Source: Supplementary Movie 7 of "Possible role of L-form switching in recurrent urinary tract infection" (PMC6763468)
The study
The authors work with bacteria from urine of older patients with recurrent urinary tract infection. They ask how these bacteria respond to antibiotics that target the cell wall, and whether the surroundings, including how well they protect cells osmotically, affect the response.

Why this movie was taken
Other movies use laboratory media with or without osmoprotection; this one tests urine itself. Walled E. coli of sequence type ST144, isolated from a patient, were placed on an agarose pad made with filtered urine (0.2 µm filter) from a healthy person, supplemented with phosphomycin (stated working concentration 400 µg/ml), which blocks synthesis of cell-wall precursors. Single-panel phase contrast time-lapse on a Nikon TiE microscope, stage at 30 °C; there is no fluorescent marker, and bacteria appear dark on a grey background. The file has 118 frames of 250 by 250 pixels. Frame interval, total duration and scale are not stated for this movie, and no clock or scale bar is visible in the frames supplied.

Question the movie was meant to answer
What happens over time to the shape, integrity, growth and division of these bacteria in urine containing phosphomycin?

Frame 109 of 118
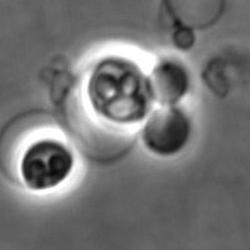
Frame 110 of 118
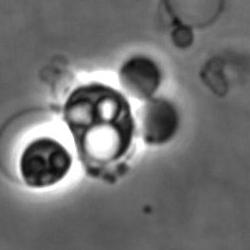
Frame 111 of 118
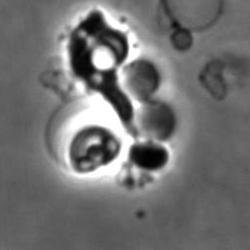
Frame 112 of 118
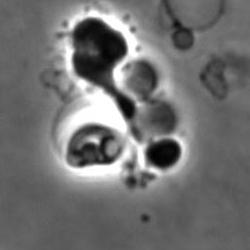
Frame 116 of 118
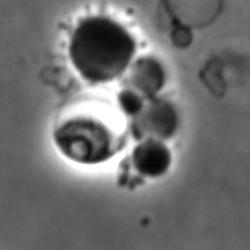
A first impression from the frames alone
Outer boundary bursts, then the wall-deficient cell is drawn out and cut into several dense bodies without a visible septum. Seen: the smooth outer arc present at 109 is gone at 110. At 111 the cell has surged away as a lobed body with a tail, leaving a dense oval. At 112 the tail has a neck and bead, and by 114 the bead is separate. All bodies stay dark, so this is not simple lysis. Known: wall-less bacteria can divide by tubulation and scission. Inference: the outer membrane held back an already deformable inner membrane, and its loss released shape change and pearling. Extrusion through a hole in leftover envelope, with mechanical tearing, is a serious alternative because the oval and bead mark the path the mother took.

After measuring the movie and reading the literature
Burst outer membrane, then a bacterium fragments
In urine with fosfomycin, one swollen wall-less E. coli (the only one of four envelope losses followed in this movie to do so) lost its outer fluid-filled envelope, shot sideways trailing a tail, and left one bead seen pinching off plus a second dense body of inferred origin; why it broke, and whether the pieces live, is untested.

What the movie cannot settle comes first: there is no membrane or DNA label, no frame interval and no drug removal, so cause and viability are untested, and this is one cell.

That cell, a fosfomycin-treated E. coli on urine agarose, carries for about 60 frames a large pale compartment bounded by a smooth arc, which I read as separated outer membrane. The event is real. The arc's dip is stable at 103-109 and absent at 110, while debris registered to within a few pixels shows no splice or drift. In the same two frames neighbours move 31-50 pixels into the vacated region, and the mother's projected outline roughly doubles, though adjoining blobs inflate this. It then moves down and sharply up, lobed and tailed. A bead joined by a dark neck at 112 is separate by 113, a frame earlier than reported; a tiny bead lies between it and a dense oval. The oval is already separate when first seen, so only one cut was watched.

The causal claim fared worse. Of four cells in this movie that lost a compartment or outline, one fragmented; two became single spheres, one leaving a small pale scrap, and one lysed. The earlier cells were smaller, so the comparison is imperfect. Conversely, in Movie 1 a body is pinched off at 69-70 while an outer crescent persists, a refutation the first reader named. Movie 4 also shows pinching without such a rupture. Rupture is therefore neither sufficient nor necessary for scission. In this cell it plausibly triggered abrupt squeezing and tearing: cluster recoil and remnants along the track favour that, but the mother's reversal of direction does not follow from simple recoil. The single neighbour that kept its arc and stayed whole is weak support for restraint.

Nothing shows the pieces are offspring. From 113 to 118 they spread slightly and pale, and summed darkness falls. Thin tethers could remain.

The paper uses Movie 7 to say that cells switch and proliferate, less efficiently, in urine; it does not describe this event. Fig. 4 gives only an overnight urine snapshot, and the supplement text adds nothing. The nearest paper opened found E. coli with swollen periplasm dividing inside an intact outer membrane, and lysis after drug-induced popping. Blebbing and scission of E. coli L-forms and pearling in Listeria are established. What remains new is small: one cell that stayed dark after an apparent spontaneous envelope rupture and left dense bodies. Labelled membranes and DNA, faster imaging of many ruptures, then drug removal, would test it.

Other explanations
(a) Ordinary L-form tubulation and scission that rupture merely released, about 0.27. For: same neck-and-bead geometry in Movies 1 and 4 (2 of 2). Against: one-frame timing tied to rupture and cluster motion. (b) Outer membrane restrained the inner body and its loss itself CAUSED shape change and pearling (first reader's inference), about 0.13. For: area rises at rupture; the 1 left cell that keeps its arc does not fragment 109-118. Against: 3 of 4 losses without fragmentation, and scission with crescent intact in Movie 1. (c) Artefact or other, about 0.05; splice, drift and focus jump are opposed by continuous static debris. Separate questions: oval came from another cell or out of focus, about 0.1 (nothing there at 110; it lies on the path); bodies still joined by threads below resolution, cannot be excluded. Lysis of the mother is not seen through 118.

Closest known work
Nearest: PMC7991099 (opened, passages read): E. coli L-forms; loosely confined cells become spheres with a vast periplasm and do not divide; after drug removal cytoplasm can divide inside an INTACT outer membrane; an outer-membrane synthesis inhibitor made it pop, then cells lysed. Same: swollen periplasm, popping. Left as new: one spontaneous rupture in urine after which the body stays dark, at least for the 9 frames 110-118, and leaves dense fragments. PMC4244569 (opened): fosfomycin E. coli L-forms, blebbing, tubulation and scission independent of FtsZ; the passages read give no burst trigger. PMC5123018 (opened): Listeria pearling, strands that shear can break; Gram-positive. PMC7264237 (opened): enlarged spheroplasts with large periplasm and vacuoles; outer membrane removed by needle leaves a flexible, adhesive inner body. PMC6463199 (opened): giant E. coli protoplasts divide after drug removal, FtsZ-dependent. Seen as search abstracts only: PMC9603335, PMC13074047, PMC8692008, PMC8853513.

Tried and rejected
Threshold segmentation of the vacuolated mother before 110 breaks it into parts, so hulls were used. Integrated darkness could not be balanced between mother and fragments before 113 (halo and vacuoles bias it). Main-bead link test at 111 uninformative. Splice or drift rejected by static debris. Lysis rejected: mother dark to 118. Left cell as source of the oval judged unlikely, not excluded. 'Outer-membrane loss causes scission' rejected as a rule: 3 of 4 losses here without fragmentation, and scission with crescent intact in Movie 1. Rates not given: no frame interval.

